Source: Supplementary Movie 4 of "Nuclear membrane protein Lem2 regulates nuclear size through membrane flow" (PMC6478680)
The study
The authors ask what sets the size of the nucleus relative to the cell in Schizosaccharomyces pombe. They delete or overexpress membrane proteins, including the inner nuclear membrane protein Lem2, and perturb membrane synthesis or nucleocytoplasmic transport, then measure nuclear and cell volume.

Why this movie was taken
It is the solvent control in a set of four movies comparing wild type and lem2∆ cells, with and without cerulenin, an inhibitor of fatty acid synthetase. Here lem2∆ cells (lem2 gene deleted) receive no cerulenin; ethanol, the drug's solvent, was added at -1 min. Cells grow at 32 °C in a microfluidic chamber. Single panel: brightfield shows the cells (magenta); Cut11-GFP marks the nuclear envelope (green, maximum intensity projection). One representative field, 61 frames, imaged every 5 min from 0 to 300 min. No clock is printed. Scale bar 10 µm.

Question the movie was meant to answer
Without the drug, how do the nuclei of cells lacking Lem2 look and behave over time, in size, shape and envelope signal, as the cells go through the cell cycle?

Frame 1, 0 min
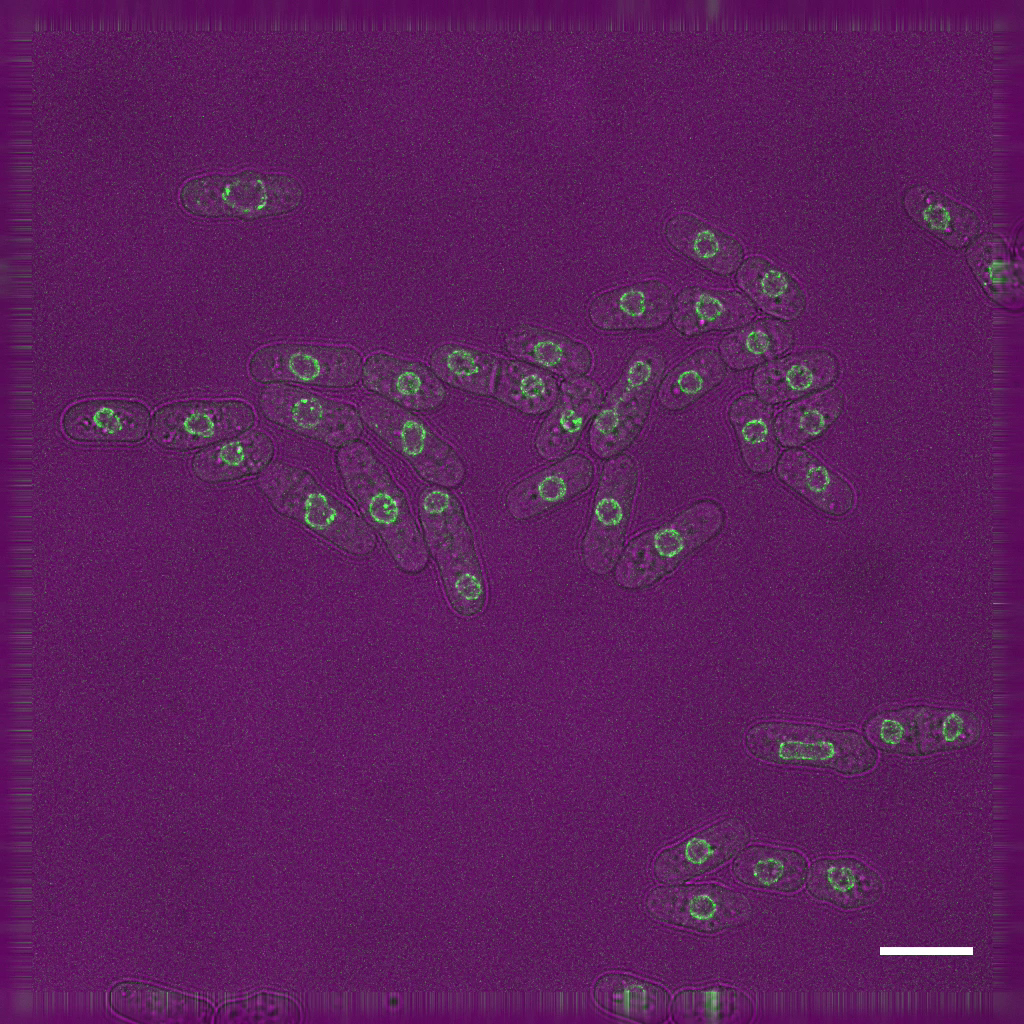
These are fission yeast, rod-shaped cells that grow at their tips and divide at a medial septum. Their mitosis is closed: the nuclear envelope stays largely intact and must gain surface as the nucleus elongates and splits. That membrane comes from lipid synthesis and from the ER, which is continuous with the envelope. Cut11 is a transmembrane nucleoporin that also joins the spindle pole bodies in mitosis, so its dotted rim reports mainly pore complexes. Lem2 normally sits in the inner nuclear membrane, and other work links it to restraining membrane flow into the envelope. Here it is absent, and without cerulenin the movie tests how such nuclei behave while lipid supply is intact.

The population is asynchronous. Most cells are in interphase with one roundish nucleus about 2.5–3 µm across. One cell at lower right is in anaphase, its nucleus stretched into a bar. In the central group, one cell has two nuclei joined by a dotted strand, probably a remnant bridge, another has nuclei near opposite ends, and a third pair is separated by a septum. Several envelopes are already lumpy or carry bright Cut11 clusters, and an isolated cell at upper left has an unusually large, patchy nucleus. Ethanol arrived only a minute ago, so these irregularities probably predate it and may reflect Lem2 loss, though only the wild-type movie can show that.

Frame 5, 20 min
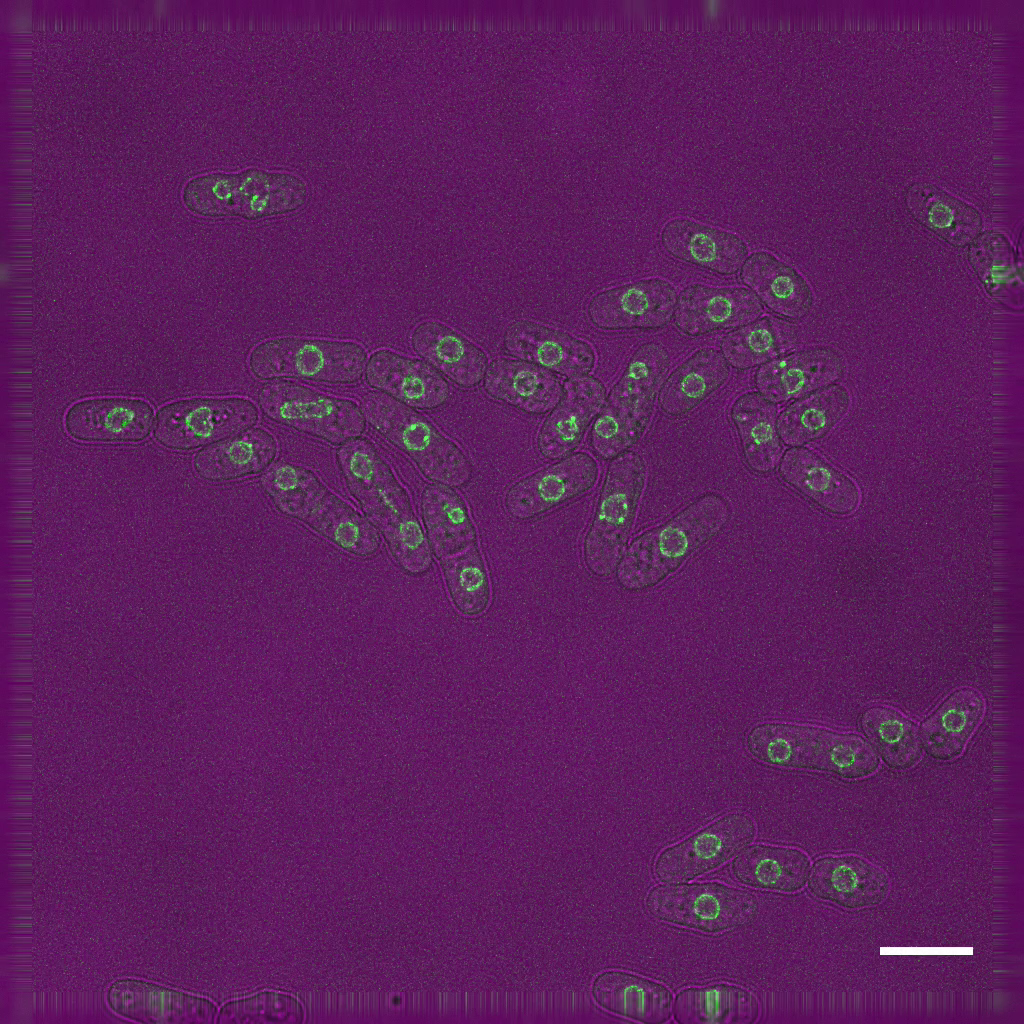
Closed mitosis keeps running without Lem2. The anaphase cell at lower right resolves its bar into two nuclei by 5 min and loses the dotted bridge by 15 min, its daughters rounding up. Two long cells in the left cluster divide their nuclei, and their neighbour has just stretched into a bar. One of the dividing nuclei was lumpy at 0 min, so that shape probably reflected mitotic entry more than Lem2 loss.

Other envelopes misbehave. The isolated cell's large nucleus becomes three unequal Cut11-lined bodies, suggesting faulty division or fragmentation. In two binucleate cells, one sister nucleus shrinks and brightens while the other stays round. Two undivided cells on the right develop Cut11 spots beside the nucleus; in one, the nucleus contracts, then re-forms a compact ring. Envelope leakage or membrane pulled outward could explain this, since other work links Lem2 to envelope sealing, but Cut11 alone cannot show it. Several initially patchy nuclei round up, so some distortion is reversible.

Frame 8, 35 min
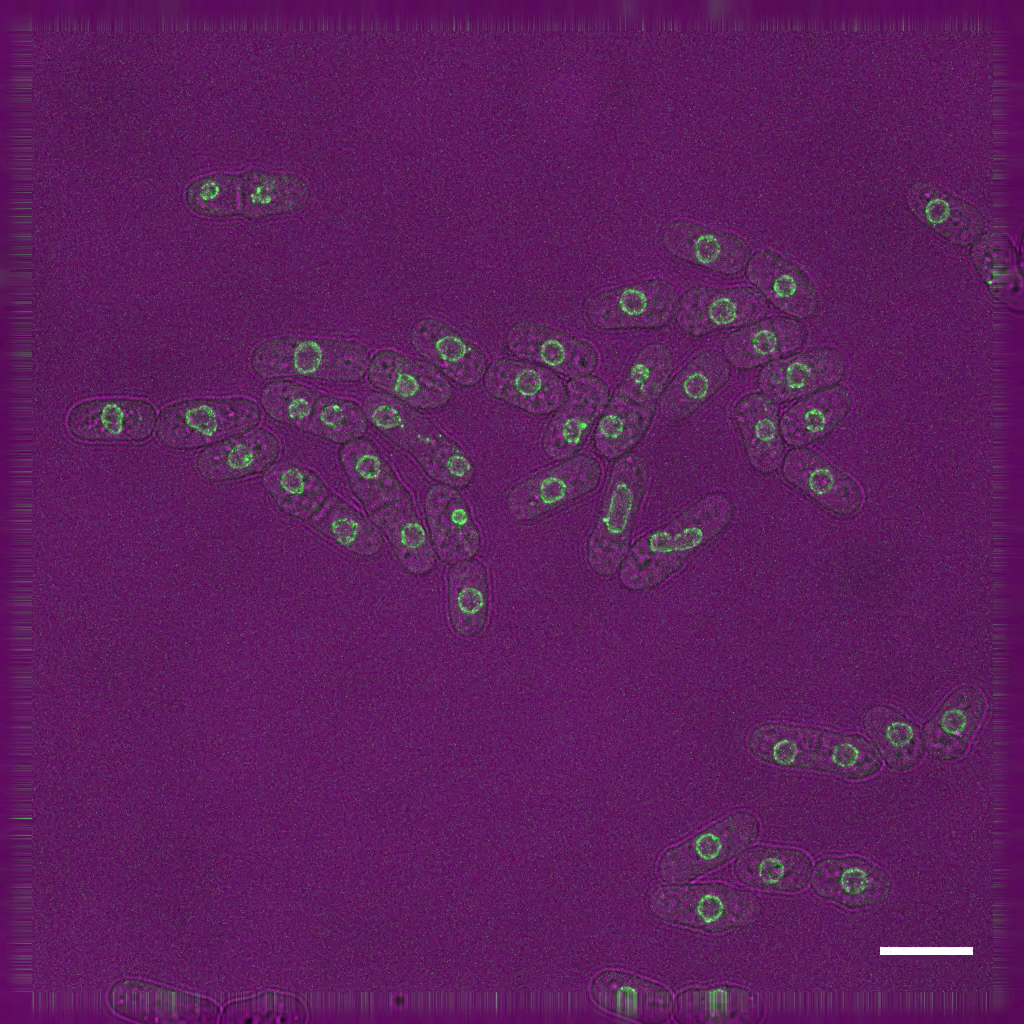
A second wave of mitosis now shows its full order. In one long central cell, the round nucleus gains two bright Cut11 foci by 25 min, which move to opposite sides by 30 min; its nucleus is a kinked bar at 35 min. These are probably spindle pole bodies. In its neighbour the foci draw the nucleus into a diamond, then a bar, as expected if the spindle pushes the poles against an intact envelope. In the left cluster, another nucleus goes from round to two nuclei joined by a dotted bridge within 15 min, its daughters already about 9 µm apart. The short cell beside it, stretched since 15 min, manages much less: its daughters lie only about 3.5 µm apart, so its spindle probably elongated little. The cells that divided earlier are laying down septa.

Inequality persists: one compact sister nucleus is now only about 1.5 µm across, while its twin stays round, and their cells have come apart. The isolated cell septates between a small ring and a clump, so its three bodies more likely came from faulty division than simple fragmentation. On the right, the Cut11 spots beside two nuclei fade and rings re-form, suggesting recovery, though Cut11 cannot show whether those envelopes had leaked.

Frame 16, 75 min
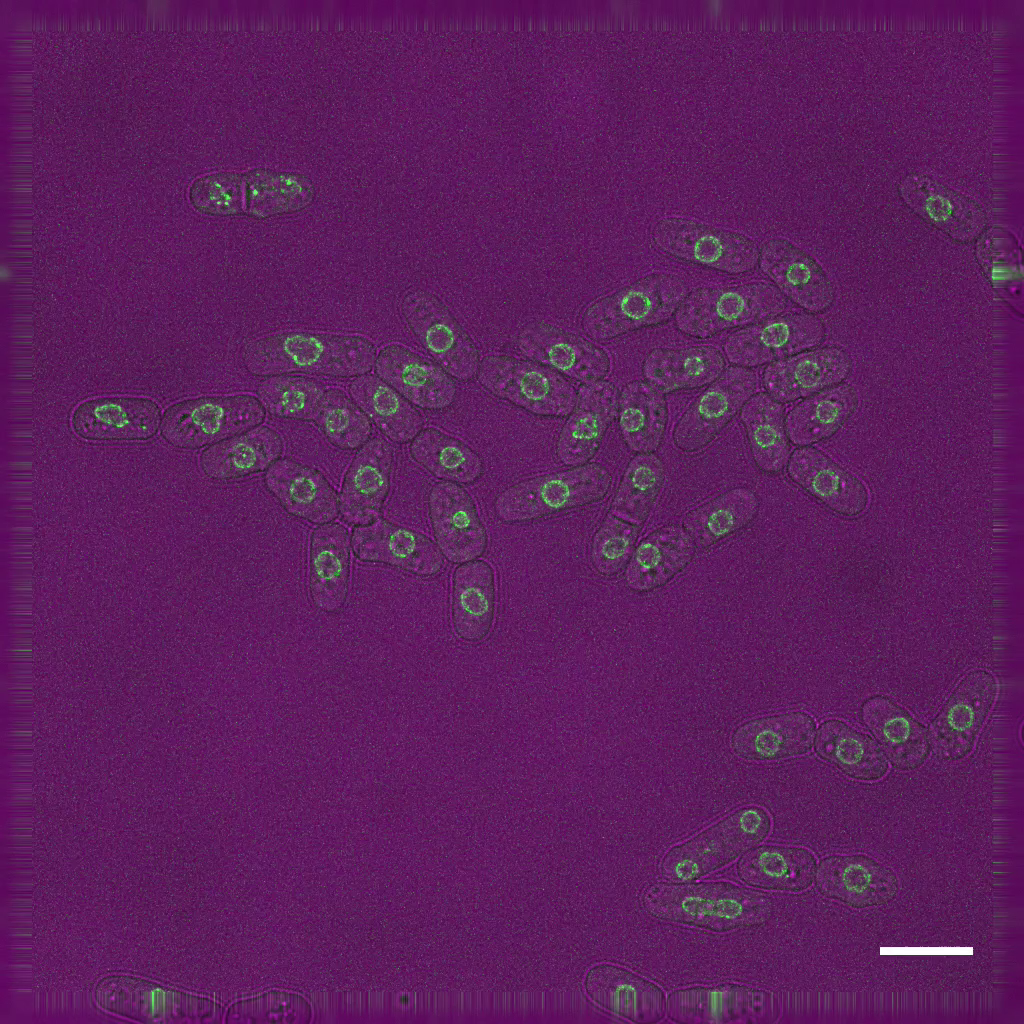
Nuclear division without Lem2 mostly runs to completion. The two central anaphase nuclei resolve by 40 min into round daughters joined by dotted Cut11 bridges, which clear by 50–55 min; both cells then septate, and one pair is coming apart by 75 min. Their slimmer bridges suggest envelope is being drawn between the daughters and then removed. In the lower-right cluster, one nucleus goes from a bar at 60 min to daughters near opposite cell ends, while its neighbour is now a dumbbell. Most earlier daughters have also separated, with round nuclei that look slightly larger as their cells grow.

The defects do not all recover. One clumped sister nucleus reopens into a small ring, but the very compact one stays under 2 µm in a normal-sized cell, so its size has not caught up. One right-hand nucleus that had seemed to recover again carries scattered Cut11 dots between 50 and 70 min, so its recovery was not lasting. The isolated septated cell worsens: its remaining ring gives way to scattered Cut11 dots, and it hardly grows, suggesting envelope breakdown or a failing cell. A long cell at left has a lobed nucleus, perhaps entering mitosis.

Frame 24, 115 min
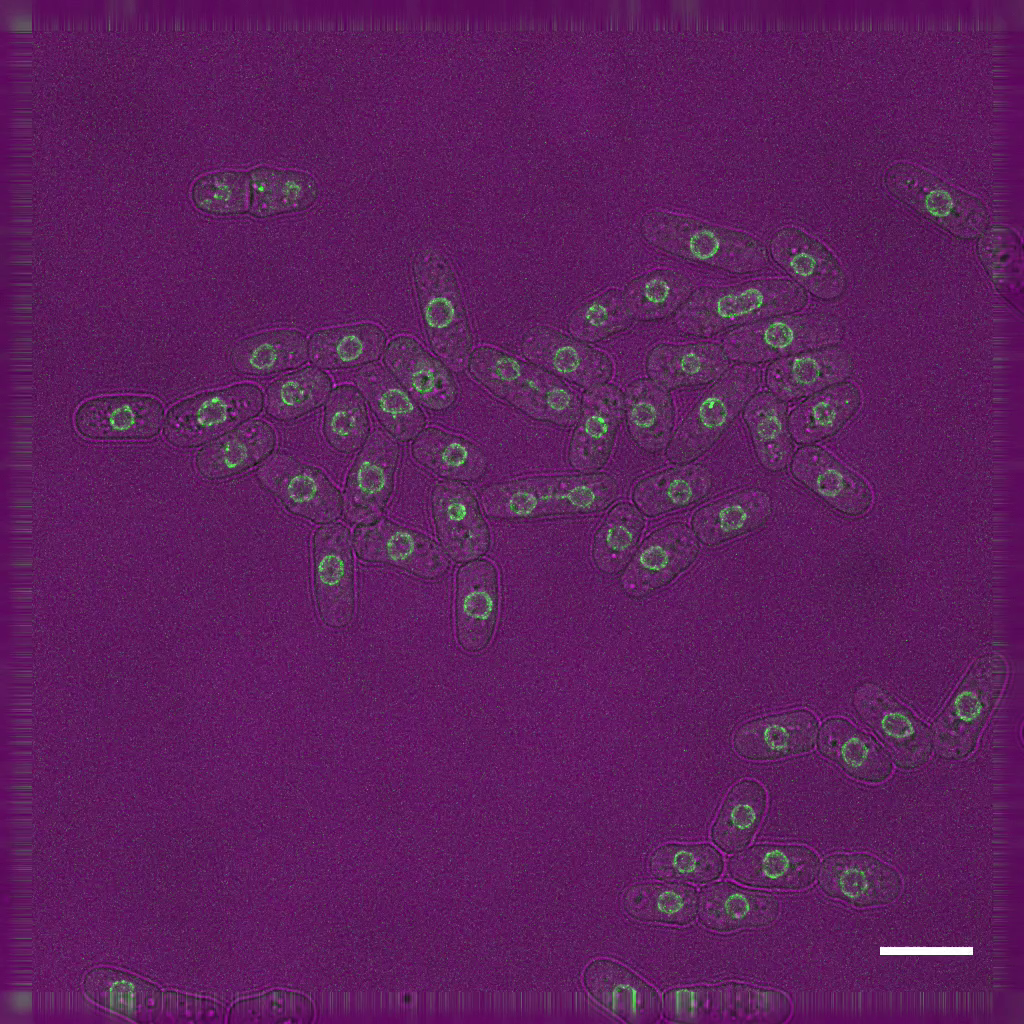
Mitosis stays fast and orderly in most of these lem2∆ cells that enter it. The lobed nucleus in the long left cell was indeed dividing: it gives two nuclei by 80 min and two separate cells by 115 min. Two long central cells go from round nuclei at 100 min to bars at 110 min and to daughters joined by dotted bridges at 115 min. An upper-right nucleus, with two Cut11 foci at 110 min, is now stretching. So spindle elongation takes minutes, while septation and separation take tens of minutes.

Another upper cell splits its nucleus by 80 min into slightly unequal daughters, and the difference persists after septation, so some inequality probably arises at division.

Other envelopes stay unstable in interphase. The central nucleus that was lumpy at 0 min still carries a Cut11 cluster around 75–90 min and then tidies into a small ring by 95–100 min, so its shape improves, although its cell has not divided. Resealing or re-expansion could do this, but Cut11 cannot tell. The compact nucleus reaches only about 2 µm. The isolated pair remains disorganised and barely grows.

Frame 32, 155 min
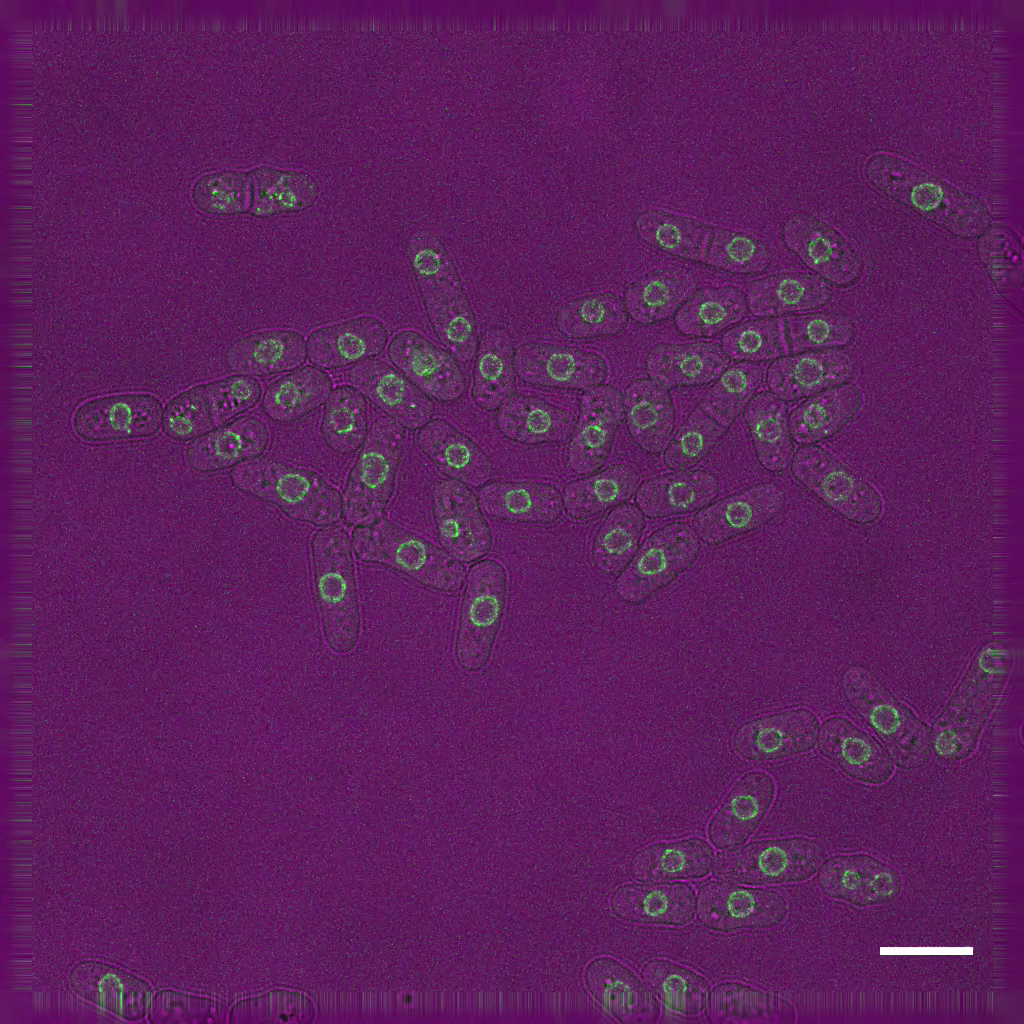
Most lem2∆ nuclei that enter mitosis still divide cleanly. The two central pairs lose their dotted Cut11 bridges by 130 min and are separate cells by 150–155 min. In a top cell, a round nucleus at 120 min becomes a bar by 130 min, bridged daughters by 135 min and two round nuclei by 140 min. Its right-hand neighbours and the upright cell repeat this order, and several now have septa. Undivided cells below the cluster lengthen while their nuclei stay large and round, so intact lipid supply probably supports both growth and mitosis without Lem2.

A cell near the left tip, whose nucleus had been lobed for over an hour, divides at 130–135 min, and Cut11 dots from its bridge linger between two small daughters. One short lower-right cell stretches its nucleus to about 5 µm by 145 min, yet its two unequal daughters resolve at 150 min only about 3.5 µm apart and gain no distance by 155 min, so spindle elongation probably fell short.

The compact nucleus breaks into a Cut11 clump around 130 min, then regains a small, off-centre ring: reshaping without lasting size recovery. A nearby cell now has a diffuse Cut11 patch over its nucleus, and the isolated pair remains disorganised.

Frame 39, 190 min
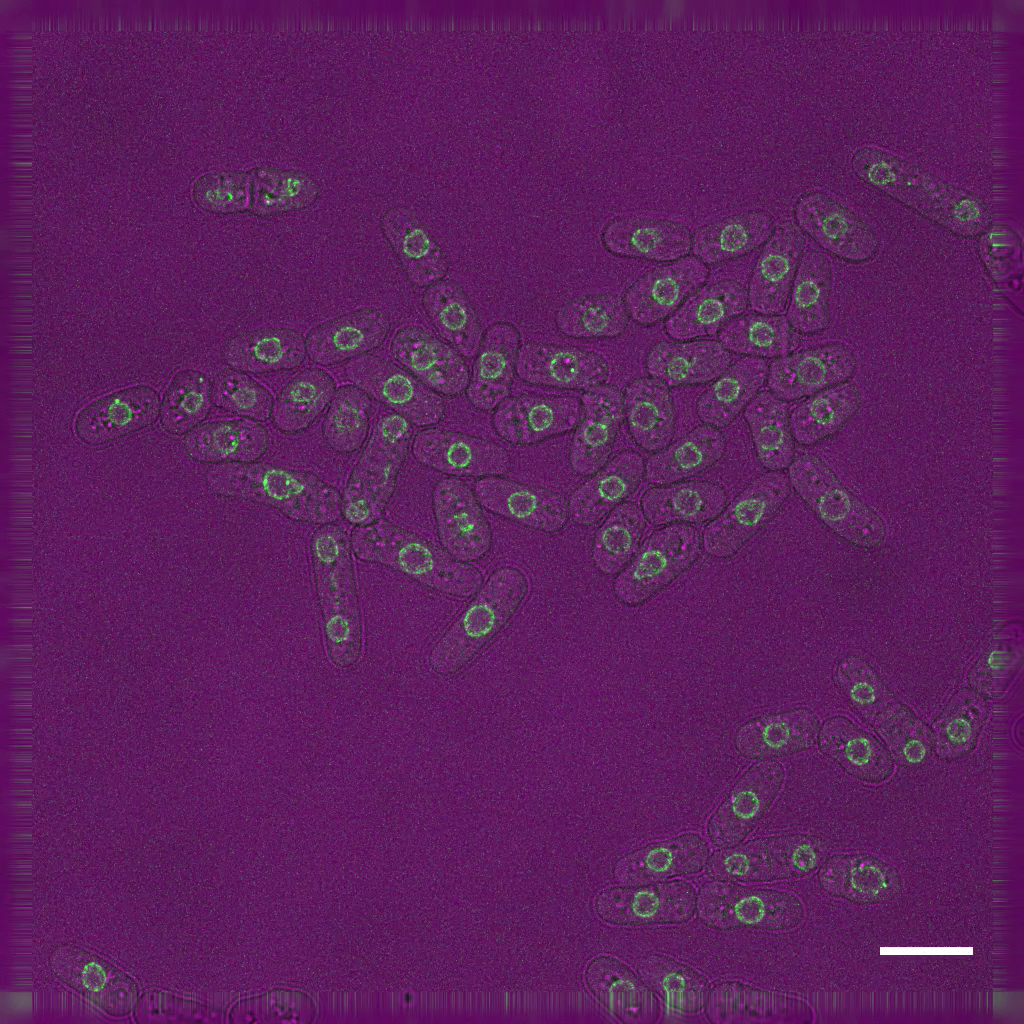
Division without Lem2 still mostly succeeds, but one nuclear division appears to reverse. In the short lower-right cell, the two small nuclei draw from about 3.5 to 2 µm apart and touch by 170 min; by 180–190 min a single, larger, patchy ring nearly 4 µm across replaces them. A faint septum line appears by about 170 min to one side of both nuclei, just as they meet. The septum probably closed beside the sisters and crowded them into one compartment, where they fused or re-formed a common envelope. Overlap in projection remains possible, and Cut11 cannot show the DNA.

Elsewhere the usual order holds. The upper-right nucleus is round at 170 min, stretched at 180 min and split by 185 min; the upright left cell goes from one nucleus to distant daughters between 180 and 190 min. Its neighbour and two lower-right cells also divide, while most earlier septated pairs separate.

The compact nucleus alternates between ring and clump, ending as an irregular Cut11 cluster, so its envelope remains unstable. The diffuse patch and the isolated pair have not recovered.

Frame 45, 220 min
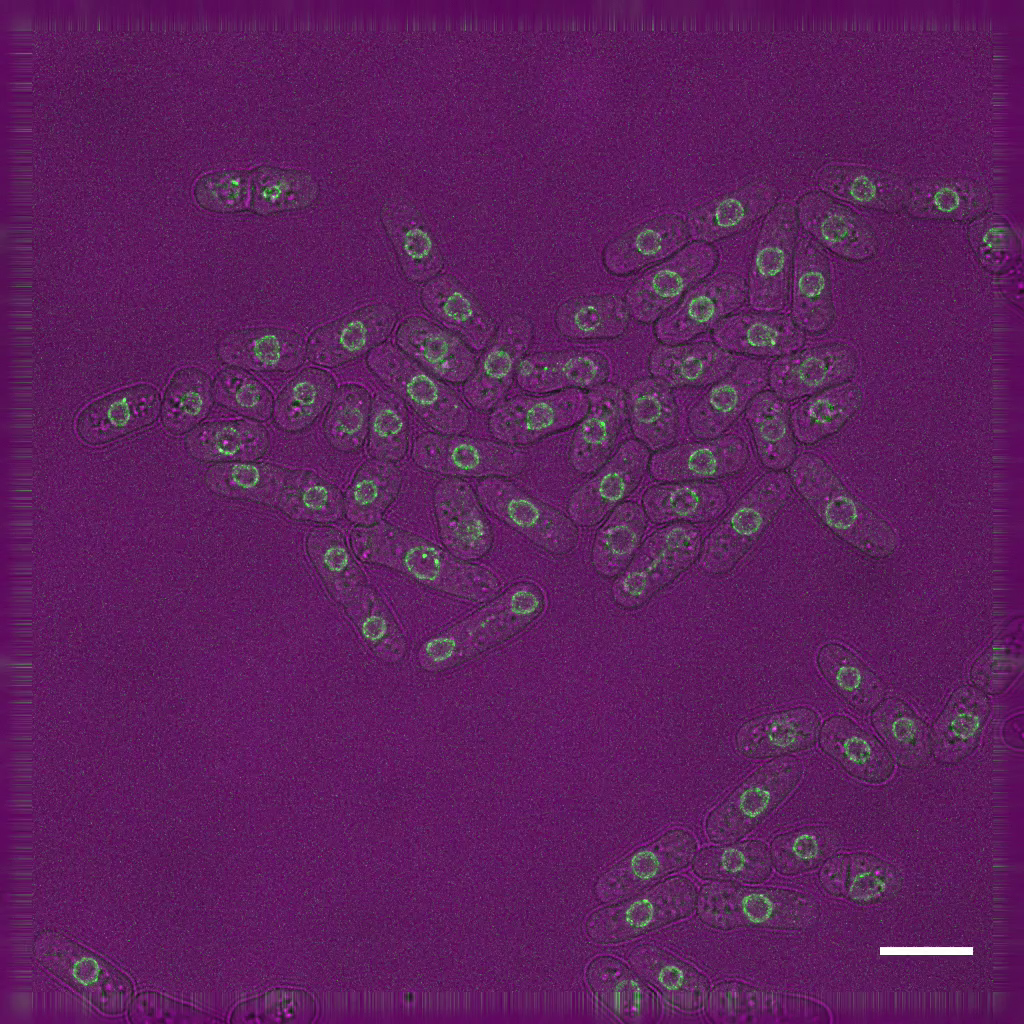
Without Lem2, sister nuclei can become unequal during division itself. In one central cell, the round nucleus is oval by 205 min and a bar by 210 min. At 215–220 min it yields one nearly normal ring and one tiny Cut11 cluster joined by dots. This strengthens the idea that some inequality arises at division, probably from uneven partitioning of envelope and nuclear contents. A cell at the cluster's lower edge, whose nucleus had been lumpy since about 195 min, also splits at 220 min, giving a small ring and a diffuse patch joined by a thick strand. Long cells with large round nuclei still divide evenly: below the cluster, Cut11 foci appear by 205 min, a dumbbell by 215 min, and distant, bridged daughters by 220 min. A neighbouring large nucleus now has similar foci, probably entering mitosis.

The short lower-right cell's off-centre septum is now distinct, with its single patchy nucleus on one side and no obvious Cut11 ring on the other. Cytokinesis therefore went ahead without keeping one nucleus on each side, probably leaving an anucleate compartment.

The unstable compact nucleus spreads into a diffuse Cut11 patch, and the isolated pair remains abnormal. Most earlier binucleate cells have septated or separated.

